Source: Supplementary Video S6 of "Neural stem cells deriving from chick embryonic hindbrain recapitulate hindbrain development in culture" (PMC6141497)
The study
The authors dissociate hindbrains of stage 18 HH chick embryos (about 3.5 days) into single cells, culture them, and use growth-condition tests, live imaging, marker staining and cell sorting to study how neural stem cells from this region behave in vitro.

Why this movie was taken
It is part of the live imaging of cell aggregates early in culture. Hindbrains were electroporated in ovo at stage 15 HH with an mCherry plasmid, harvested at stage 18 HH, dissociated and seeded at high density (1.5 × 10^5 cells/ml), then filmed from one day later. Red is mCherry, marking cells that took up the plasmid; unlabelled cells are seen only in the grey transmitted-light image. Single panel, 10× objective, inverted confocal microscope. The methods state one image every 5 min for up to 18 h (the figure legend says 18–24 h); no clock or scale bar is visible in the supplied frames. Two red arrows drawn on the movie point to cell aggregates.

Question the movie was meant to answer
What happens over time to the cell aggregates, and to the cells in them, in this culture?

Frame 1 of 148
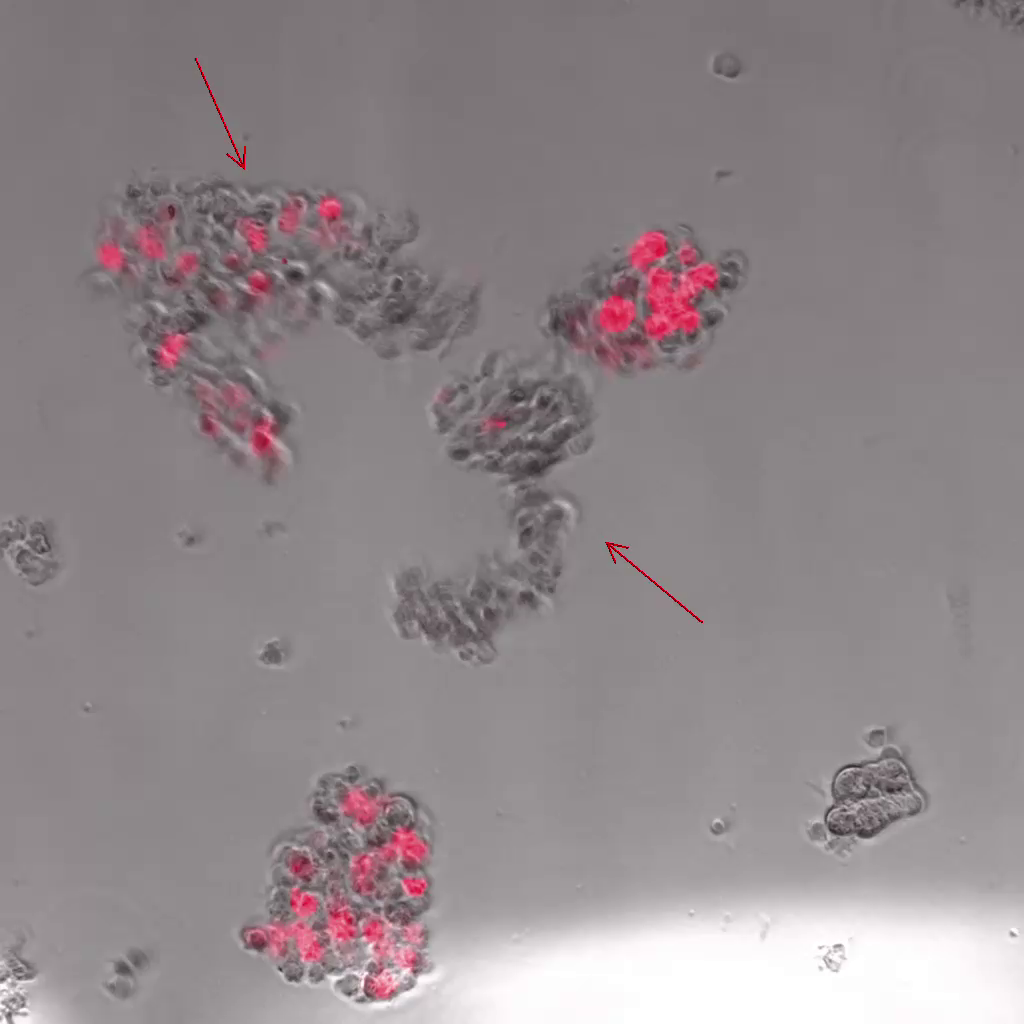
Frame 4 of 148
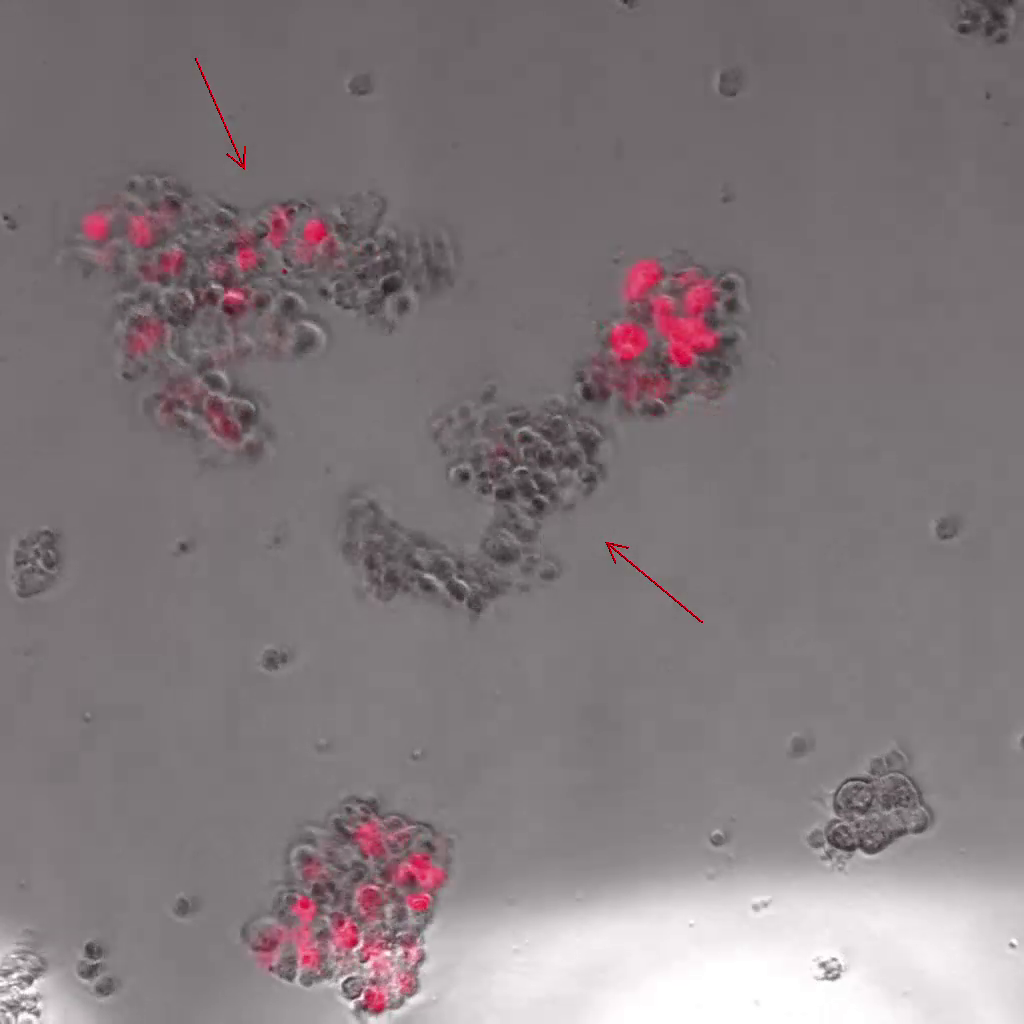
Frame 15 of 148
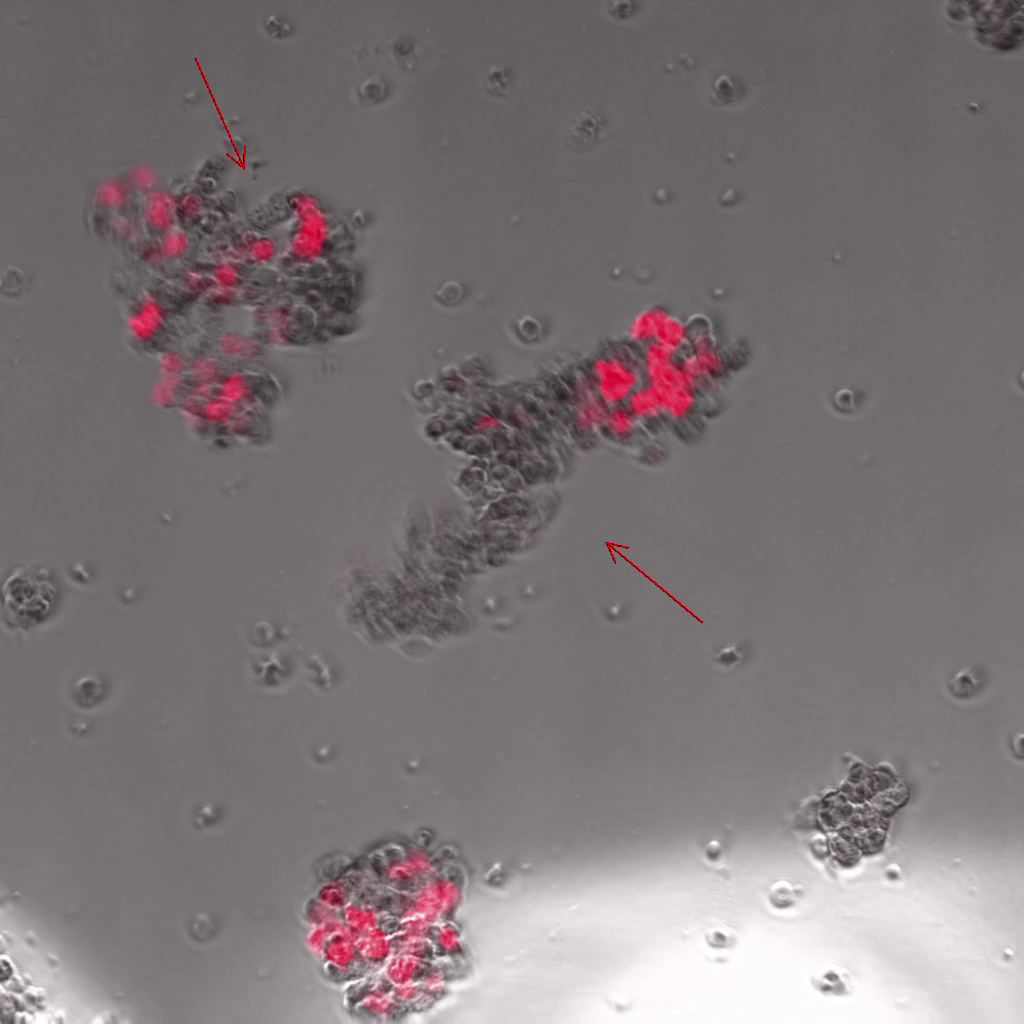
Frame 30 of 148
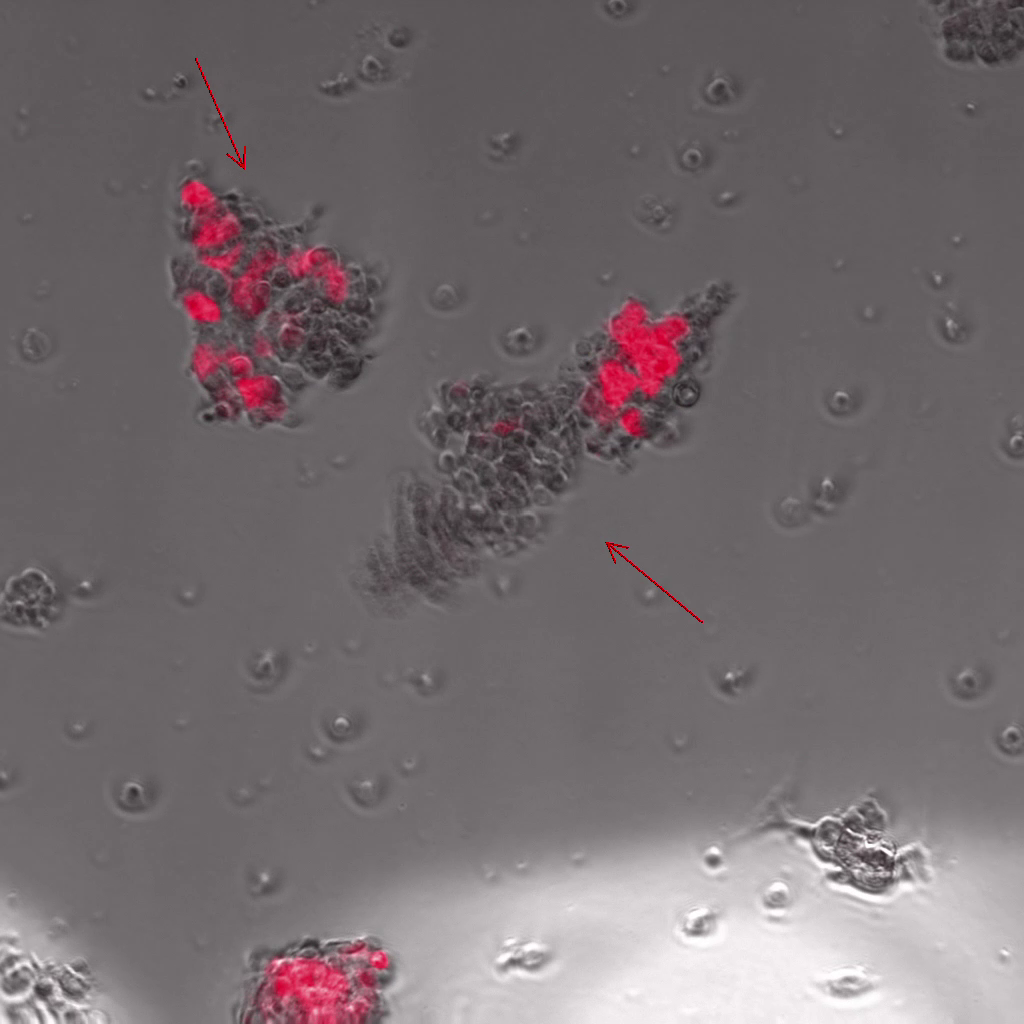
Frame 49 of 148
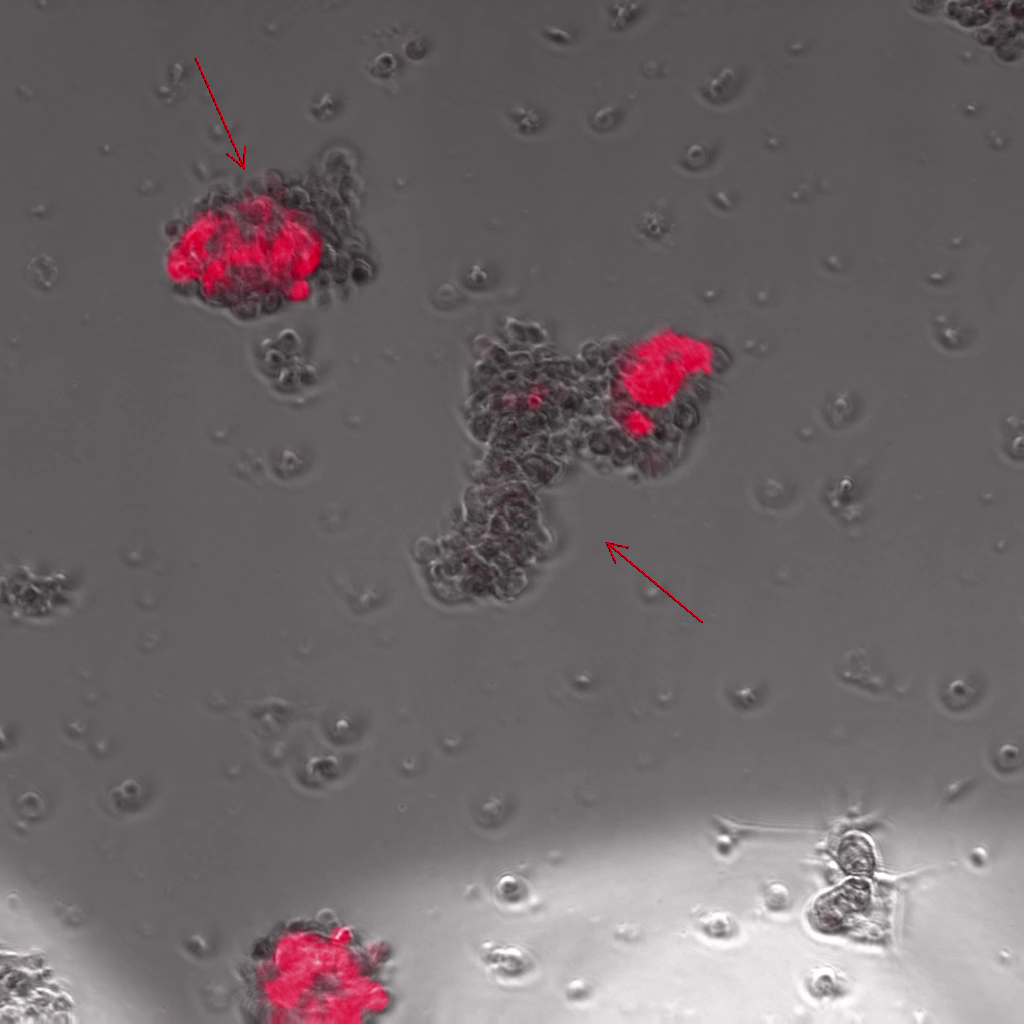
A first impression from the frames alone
An aggregate with no arms to fold also goes from a mosaic to a nearly continuous mCherry domain. In early frames this cohesive oval is a mosaic of mCherry cells with unlabelled cells between them. By the middle of the movie the visible part is almost fully mCherry-positive, with unlabelled cells mainly at the rim. The notes explain the dense domain of the upper aggregate largely by a labelled arm folding in, but this aggregate has no such arm. Its change therefore needs another cause: brightening of dim cells, compaction in depth, tilt, or movement of unlabelled cells to the outside. Sorting is only one of these possibilities. The aggregate is partly cut off by the field edge for much of the movie, which limits the comparison.

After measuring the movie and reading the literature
Shrinking or tipping cell clump looks solidly red
One clump of chick hindbrain cells at the bottom edge of a movie goes from scattered red cells to a nearly solid red centre, and most of this is what one expects if the clump shortens or tips so that cells overlap and the red signal brightens, without showing that red and unlabelled cells sort apart.

What cannot be tested comes first: the movie has no depth data and no marker for unlabelled nuclei, so neither overlap in depth nor sorting can be shown directly. The claim concerns one aggregate, and none of five other movies repeats the event (0 of 5).

In that aggregate the observation holds. At frame 1 it is a mosaic, 30% labelled, in separate patches. By frames 21-22 the patches have largely joined, and at the end the visible interior is 97% labelled. The change survives many thresholds.

The first, fast step is frames 13-22. The field edge already cuts part of the outline then, so I measured the region spanned by red cells, which is almost uncut. It shrinks 41%, while red area and summed red each fall only 11%; its height falls 37% and its width 10%. The clump therefore shortens mainly along one axis, as if folding or tipping, and frame-by-frame views show the upper side foreshortening. Folding its own early mosaics in half, with no sorting, gives 47-51% coverage and 72-78% in the interior, slightly above the observed 38-41% and 68-71%. Selective cell movement is thus not needed for this step; true compaction and tipping cannot be separated.

The second step is brightening. Red peaks near the edge rise about 1.3-fold. The middle complex brightens with no rise in its interior labelled fraction by frame 74, and all three aggregates approach one display level. The unlabelled clump stays dark.

Several results go against a complete account. Late interior coverage exceeds every no-sorting model, most clearly at the high threshold: 0.89 against 0.51-0.59 with 1.3-fold gain and at most 0.79 for three overlaid copies. Random packing predicts a more labelled rim than is seen, at frame 1 as well as later. Only a cap is visible from frame 23, so selective view, stronger brightening, added cells or some sorting may explain the excess.

Sorting predicts that the rim loses label. It does not lastingly: 0.11 at frame 1, a dip to 0.06 at frame 34, then 0.10-0.23.

The upper aggregate changes likewise, making 2 of 3 in the field. Fig 2F shows that as compaction, with the bottom aggregate cropped out. Fig 3A and S7 show a labelled core without comment. Core/rim sorting in mixed aggregates is established elsewhere.

The first reader was right that no folding arm is required and that sorting is only one option. What is left as new is small: a second, unreported aggregate with the same, mostly ordinary, change.

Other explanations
Sorting of labelled cells inward, contributing measurably (about 20%). For: late interior excess over every no-sorting model; 1 of 5 other movies has a labelled core; the paper's Sox2 core/HNK1 rim. Against: rim already label-poor at frame 1 and not lastingly poorer later; early step needs no sorting. Its direct test (labelled/unlabelled nuclei by depth) cannot be run.
Tipping on end as the main geometry of the early step, rather than true compaction (about 45%; a version of the best explanation, not exclusive of it). For: height -37% against width -10%; abrupt foreshortening and blur on the upper side. Against: the hull had already shrunk from frame 1 to 13; the neighbouring upper aggregate shrinks lastingly, 58,249 to 26,349 px.
Brightening alone (about 5%). Against: 2x gain on frames 1-13 gives interior only 0.63-0.69; it cannot shrink the red hull.
Fusion with a labelled aggregate from below the field (about 7%). For: red sum jumps 1.15M to 1.55M between frames 93 and 97. Against: the visible top also moves up then (934 to 916), exposing more. Not excluded.
Cropping as the whole cause (about 5%; it surely biases late values). Against: the red hull fills in before the edge cuts it appreciably.

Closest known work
Nearest: PMC6141497 (opened, source): same movie, compaction of the neighbouring aggregate. Left as new: only that an unarrowed, armless aggregate in the same field shows the same change, with measurements.
PMC4448751 (opened): avian enteric neurons sort to the core of aggregates with less adhesive crest cells outside. Same core/rim form; differs in having identity markers and adhesion evidence.
PMC7788919 (opened): mixed mouse ES aggregates sort to core or shell over 24-48 h by cadherin status, with optical sections and inner/outer quantification, the test lacking here.
PMC10911165 (opened): same lab, chick hindbrain cultures; control-GFP cells stay rounded within spheres; passages read do not describe a mosaic-to-core change.
PMC3367915 (opened): adhesion and aggregation of neural stem cells; passages read have no label redistribution.
PMC3925315 (not opened, abstract only): wild-type ES cells sort inside E-cadherin-null cells.

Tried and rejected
Outline area as the measure of compaction at frames 17-22: rejected as main evidence because the field edge already cuts the outline; replaced by the red hull.
Random-label packing, pancake to sphere: interior 0.53-0.68 for labelled fractions 0.18-0.25 without gain, near the early step; but its rim (0.25-0.37) is well above the observed 0.12. It is also too high for frame 1 (0.21-0.27 against 0.11), so the real outline includes halo or a pre-existing unlabelled rim. This mismatch goes against fully random placement from the start, and is not evidence for later sorting.
Brightness control: the steady red object at x610, y545 (149-155) is the drawn arrow, not a cell.
Radial profiles in other movies: rough outlines, qualitative only.
Three overlaid copies do not conserve a compacting outline and serve only as an upper bound.

